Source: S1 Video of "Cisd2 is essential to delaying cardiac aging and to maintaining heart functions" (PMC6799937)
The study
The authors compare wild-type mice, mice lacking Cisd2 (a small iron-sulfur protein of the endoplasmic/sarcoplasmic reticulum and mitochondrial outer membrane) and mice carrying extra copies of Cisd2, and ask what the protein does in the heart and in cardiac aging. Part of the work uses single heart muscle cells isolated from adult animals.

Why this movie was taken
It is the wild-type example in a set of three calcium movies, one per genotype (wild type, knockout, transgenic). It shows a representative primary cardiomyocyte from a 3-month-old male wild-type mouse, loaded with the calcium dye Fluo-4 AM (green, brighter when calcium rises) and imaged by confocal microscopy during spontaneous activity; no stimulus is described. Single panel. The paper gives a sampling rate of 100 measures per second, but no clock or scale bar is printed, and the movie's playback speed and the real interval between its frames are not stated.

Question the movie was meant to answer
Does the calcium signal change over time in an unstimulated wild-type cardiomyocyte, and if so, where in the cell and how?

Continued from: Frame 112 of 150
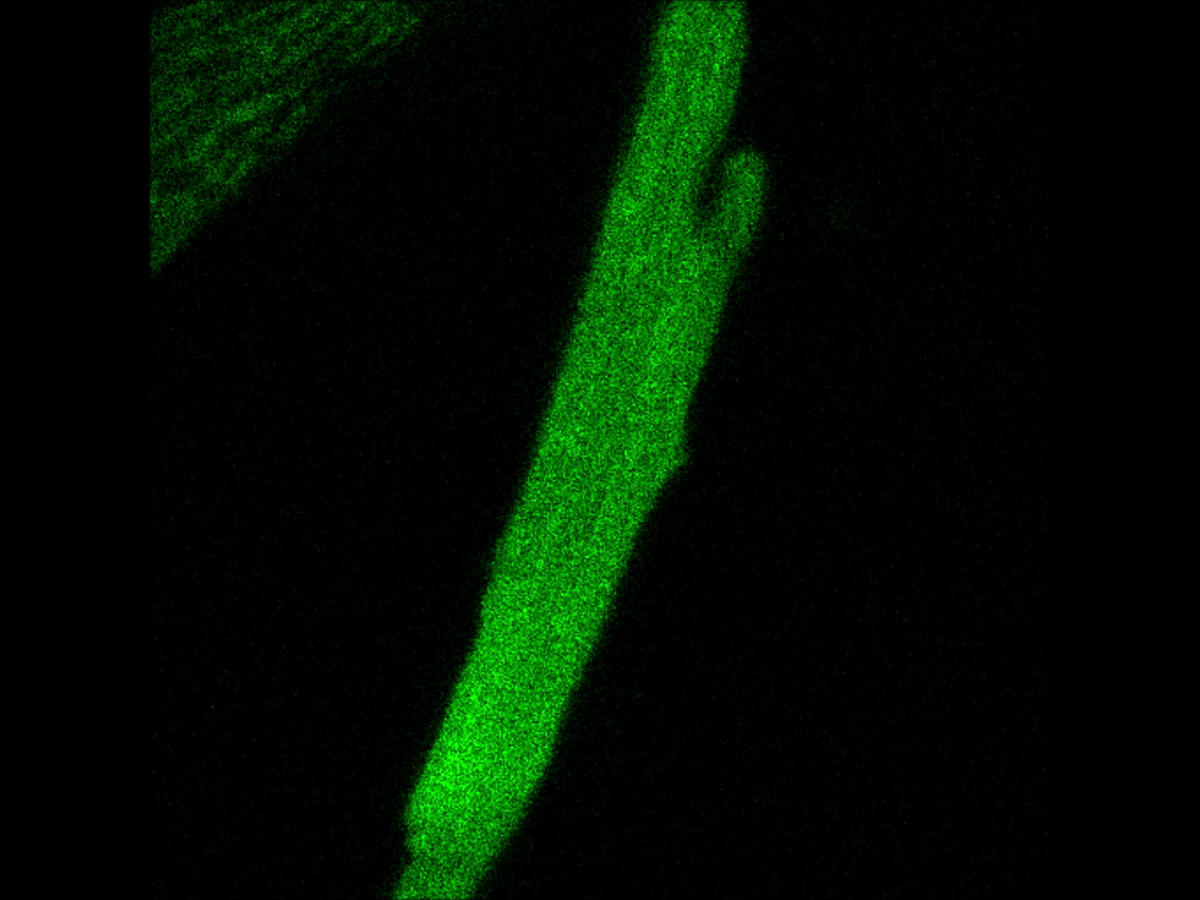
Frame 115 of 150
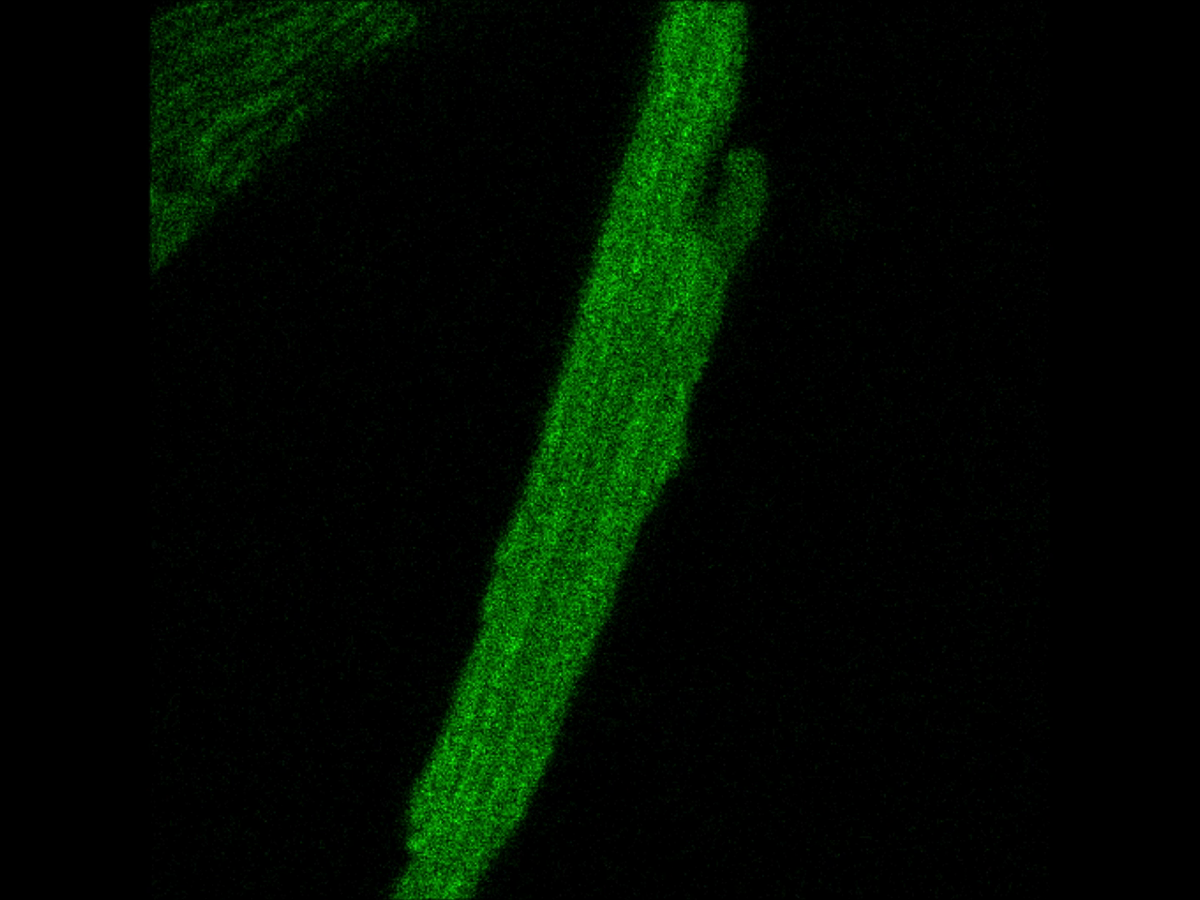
The cell clears the large calcium rise and returns to rest. Fluo-4 is still high at frame 114, but that is the same image as frame 112, so it does not show calcium being held up. By frame 115 the whole shaft and the side branch have dimmed, most steeply toward the unbranched end, and the lengthwise streaks show again. SERCA probably returns most of this calcium to the reticulum, with the sodium-calcium exchanger expelling the rest.

The unbranched end is now no brighter than mid-shaft, as after the rise at frame 37. This gives no support to markedly slower clearance there, leaving larger or later release as likelier reasons for the recurring slope, although sampling is too sparse to compare decay rates.

The shaft opposite the branch base keeps a small patch about a quarter brighter than rest, either a weak local release at this often active level or a remnant still clearing. The branch's outer edge returns outward as calcium falls, which fits relaxation, but a focus shift remains possible. The neighbour shows no matching fall.

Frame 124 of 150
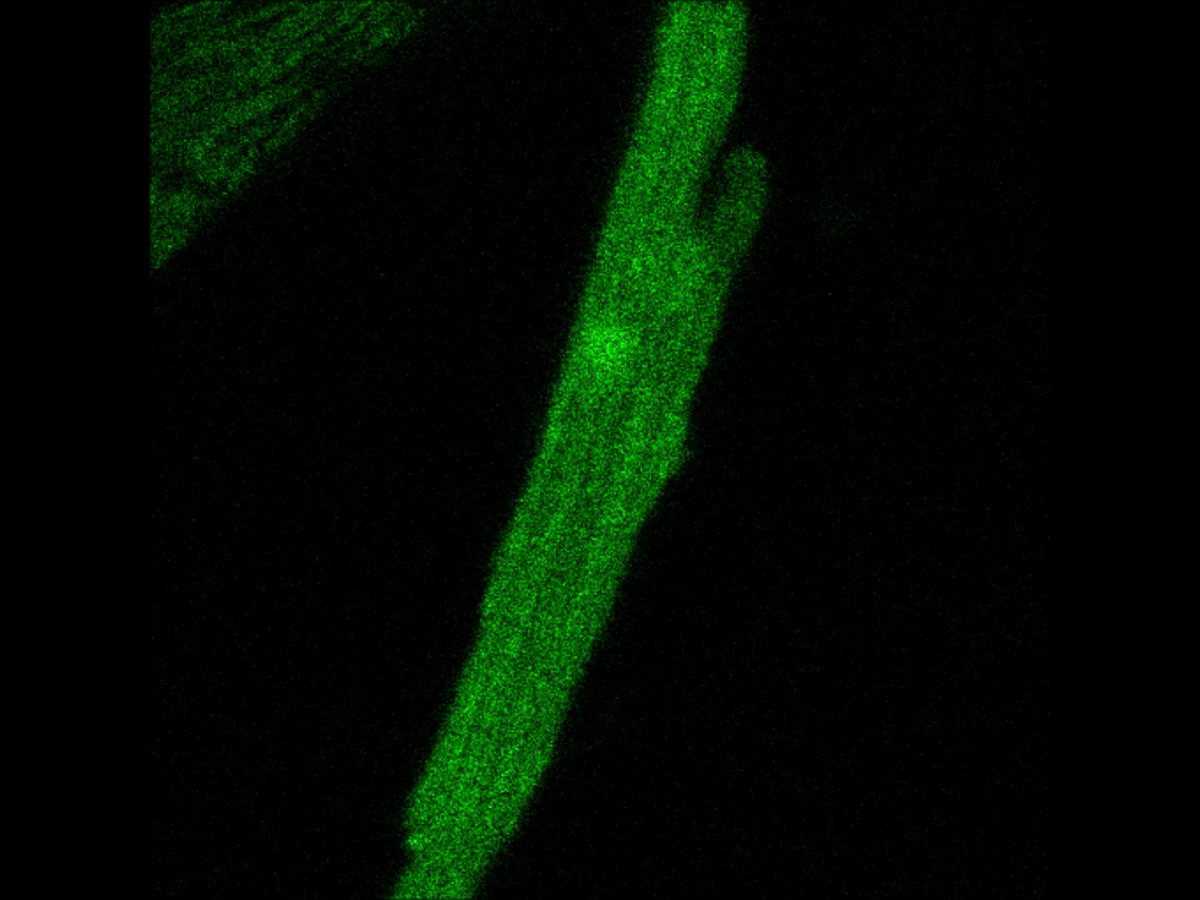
The cell goes from rest back to small local calcium releases, and by frame 124 one of them is brighter than earlier local patches. Fluo-4 stays low and fairly even through frame 118. At frame 121 several places are active in one image: a streak in the shaft beside the branch base (about 1.4 times resting), a brighter patch slightly nearer mid-shaft (about 1.6 times), and a broad weak rise near the unbranched end. Frame 123 repeats that image. By frame 124 the streak and the weak rise have faded, and a rounded patch, about 1.8 times resting and two-fifths of the cell's width, is bright near the edge opposite the branch, close to the brighter patch of frame 121.

The patch is wider than a typical spark, so a cluster of ryanodine receptor sites probably opened together. It may be a separate release, or neighbouring sites primed by calcium from the earlier one; sparse sampling cannot tell. The rest of the shaft stays near rest, so this is not yet a wave, and whether it will spread or fail is unknown.

These sites extend across much of the shaft, so the excitable area near the branch is probably a broad region rather than one fixed site.

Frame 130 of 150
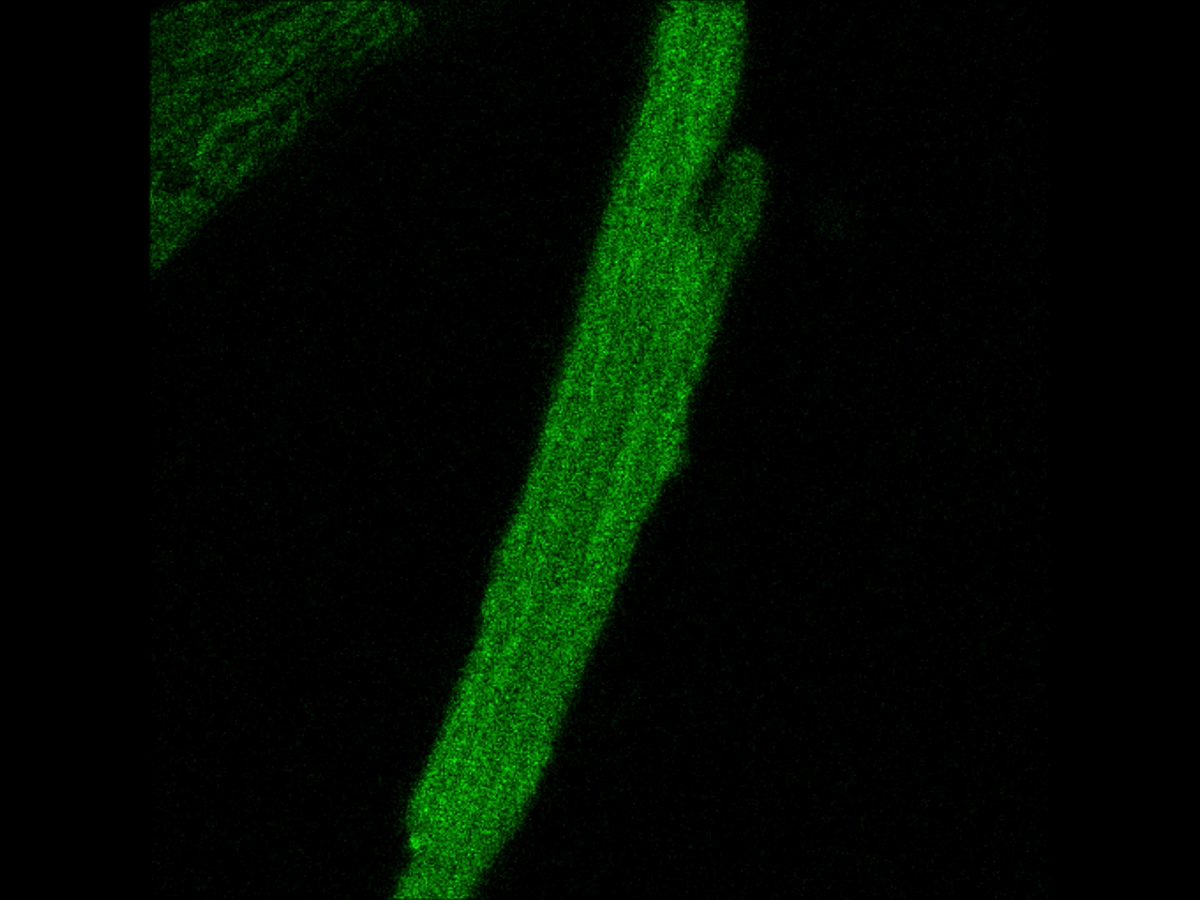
The cell turns its local activity into a full calcium wave, which it clears before frame 130. At frame 127 Fluo-4 is high from the branched end, side branch included, along most of the shaft, then drops abruptly before a still-resting unbranched end. That unreleased stretch, bounded by a slanting front, fits ryanodine receptors being recruited in sequence away from the branch and argues against an action potential.

The rounded patch at frame 124 lies inside the released region and could have ignited the wave in both directions, but the onset was not captured. If so, the store was probably refilled enough here for neighbouring sites to respond, unlike in the failed releases.

This restores wave travel away from the branch, which I had doubted at frame 88, as a likely cause of the recurring slope toward the unbranched end. By frame 130 calcium is near rest along the whole cell, probably through SERCA and the exchanger; the front's final passage was missed. The neighbour stays dim.

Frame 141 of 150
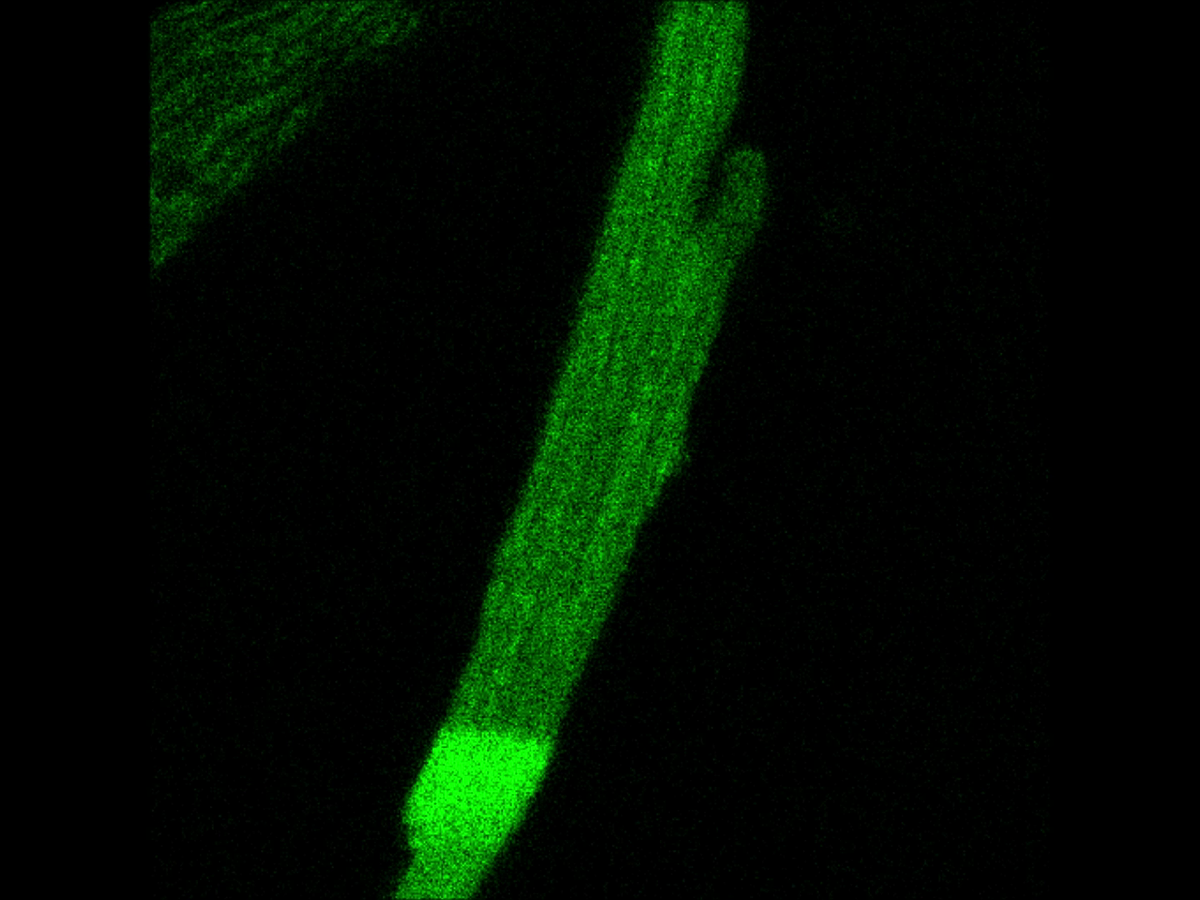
The cell rests while its sarcoplasmic reticulum probably refills, then releases calcium strongly near the unbranched end. Fluo-4 stays low and fairly even from frame 130 through frame 137, with no clear patch at the often active branch base. By frame 139 a very bright band fills the shaft's full width, ending abruptly toward mid-shaft and fading more gradually into the dimmer tip. This could be a wave heading toward the branch, as at frame 20, with ryanodine receptors firing in sequence at the front and SERCA clearing behind.

However, the edge looks straighter to the image rows than square to the cell's axis, so a sudden cell-wide release beginning partway through a scan could look similar; sharp edges seen earlier may need the same caution. A large local release also remains possible. Frame 141 matches 139 and may be a repeat, so neither movement nor stalling is shown. The neighbour stays dim.

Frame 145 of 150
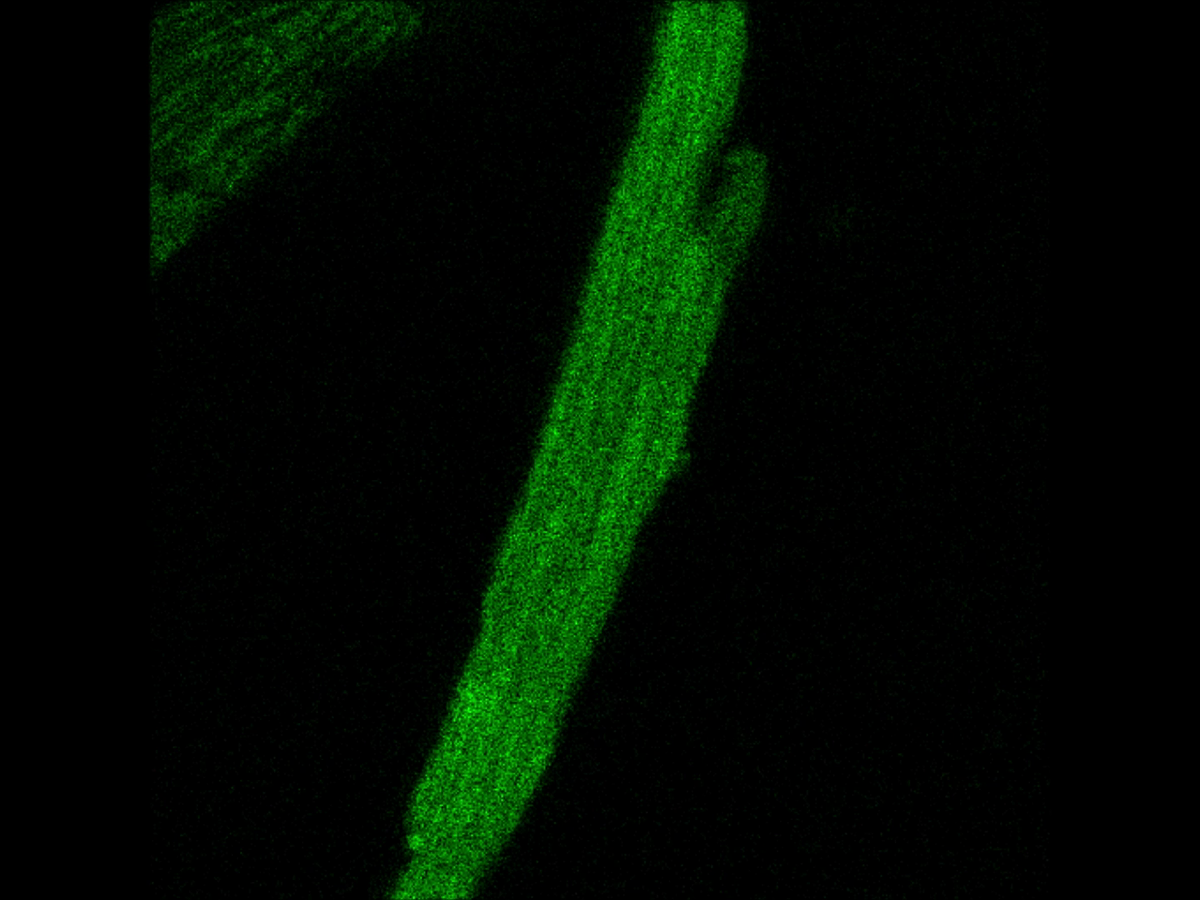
The cell follows the release near its unbranched end with a large calcium rise through the branched half, then clears it. By frame 142 Fluo-4 is more than twice resting from mid-shaft through the side branch, while the unbranched end has fallen almost to rest. This order fits a wave travelling toward the branch, with SERCA clearing calcium behind it, and makes the purely local release I considered at frame 141 unlikely. One wave would, however, have had to cover most of the cell between two successive images, clearly faster than the wave of frames 20-22, and no leading front is left. A second release in the branched half, joining it as at frame 7, is therefore also possible, and a cell-wide release scanned too slowly could look similar. The dim tip at frame 141 modestly favours a wave. Frame 144 is a repeat, so it shows no plateau.

The branch's outer edge draws in toward the shaft while calcium is high and returns by frame 145, whereas the notch near the recovered unbranched end does not move, so contraction and relaxation probably follow the calcium locally. Calcium is then near rest, except for a faint patch at the shaft edge toward the unbranched end, perhaps a small new release. The neighbour stays dim.

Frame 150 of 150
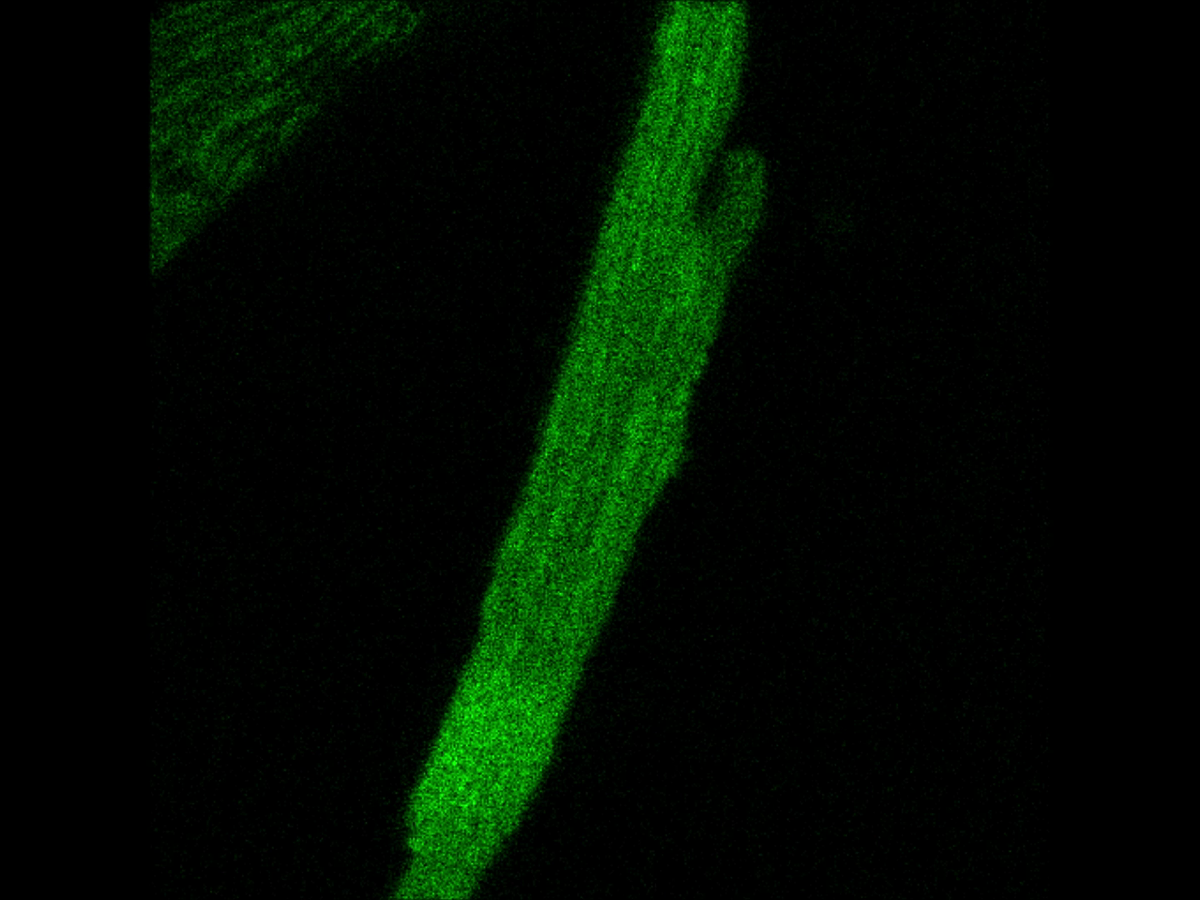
The cell starts another calcium release near the unbranched end before the movie stops. The faint Fluo-4 patch at frame 145, on the shaft edge opposite the branch, becomes by frame 148 a zone across the full shaft width, extending mainly toward the tip. This supports a small new release rather than leftover calcium, with ryanodine receptors probably recruiting neighbouring sites. The zone is dimmer than the band at frame 139 and blends gradually into mid-shaft, so the store is probably only partly refilled.

Mid-shaft and the branched half stay low. They released later in the preceding event, if that was a wave, so their receptors have probably had less time to recover. Frame 150 seems to repeat 148, leaving it open whether this release spreads or fails.

Overall, this unstimulated wild-type cell alternates local releases, at least one clear wave and larger rises, repeatedly clearing its calcium. Both ends can initiate activity, but the sparse sampling leaves wave speeds and decay rates unmeasured.

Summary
This unstimulated wild-type cardiomyocyte repeatedly releases calcium and clears it. Ryanodine receptors on the sarcoplasmic reticulum probably supply the calcium, each site triggering the next in waves, while SERCA refills the store and the sodium-calcium exchanger expels the rest. These molecules are known from other work, not imaged here.

The cell shows only weak local activity at frames 1-4, then a partial, sharp-edged release at frame 7. A wave probably runs toward the branched end at frames 20-25. Larger rises follow at frames 37, 52, 67, 85, 97 and 112, all highest toward the unbranched end. Between them, local releases fade without visible spread (frames 31, 49, 58, 61, 79; probably 106). The patch at frame 124 precedes a probable wave away from the branch at frame 127. At frames 139-142 release passes from the unbranched end to the branched half, perhaps with a second release there, and a new one starts near the unbranched end by frame 148. Calcium returns near baseline after each completed event. Each image is held for three frames, so the cell is seen only 50 times, and real times are unknown.

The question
Yes: calcium changes repeatedly without a described stimulus, and the movie shows this clearly. Frames 13, 46, 70 and 118 show Fluo-4 at or near rest, whereas frames 52, 85 and 112 show rises along most or all of the visible cell. Local patches reach about 1.2-1.8 times resting, and one full-width local release (106) about twice. Large events reach about 1.4 to 2.5 times, underestimated where the display saturates. Local activity occurs near the branch base (31, 79, 121-124), along the branch-side edge (61), beyond the branch (1, 49, 58, 106) and near the unbranched end (121, 148-150).

How the large rises spread is only partly answered. Frames 20-25, 124-127 and 139-142 favour waves in both directions, but onsets are missed, sampling is sparse, and slow scanning could sharpen or tilt edges. The outline moves slightly where calcium is high, probably brief contraction. Speed, decay rate and any role for Cisd2 cannot be judged from this cell.

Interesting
1. The shaft near the branch base (frames 31, 79, 121-124) and the shaft beyond the branch (1, 49, 58, 106) release calcium repeatedly. They may hold sensitive ryanodine receptors or altered T-tubules. Recurrence is fairly sure, the cause unknown. Fast line scans, followed by T-tubule and receptor staining of the same cell, would test this.

2. Several large rises peak toward the unbranched end (frames 37, 52, 67, 85, 97, 112). This could reflect late-caught waves, larger release or slower clearance. The pattern is fairly sure; the cause is open. In rat myocytes, waves can trigger an action potential and convert into whole-cell transients (PMC5852542), so both may occur. Fast imaging with voltage recording would separate them, and local caffeine would compare stores. One elongated spot between the branch and mid-shaft is raised more than its surroundings in each of these rises; it may be a nucleus, which a DNA stain would test.

3. Local releases usually fade, but the patch at frame 124 may have ignited a wave. Earlier work described large sparks as common starting sites for waves (reviewed in PMC8706945). Store refilling could set the threshold; this is tentative, because the onset was missed. Imaging reticulum calcium alongside cytosolic calcium, while slowing SERCA or sensitising ryanodine receptors with low caffeine, would test whether store load or receptor recovery decides the outcome.

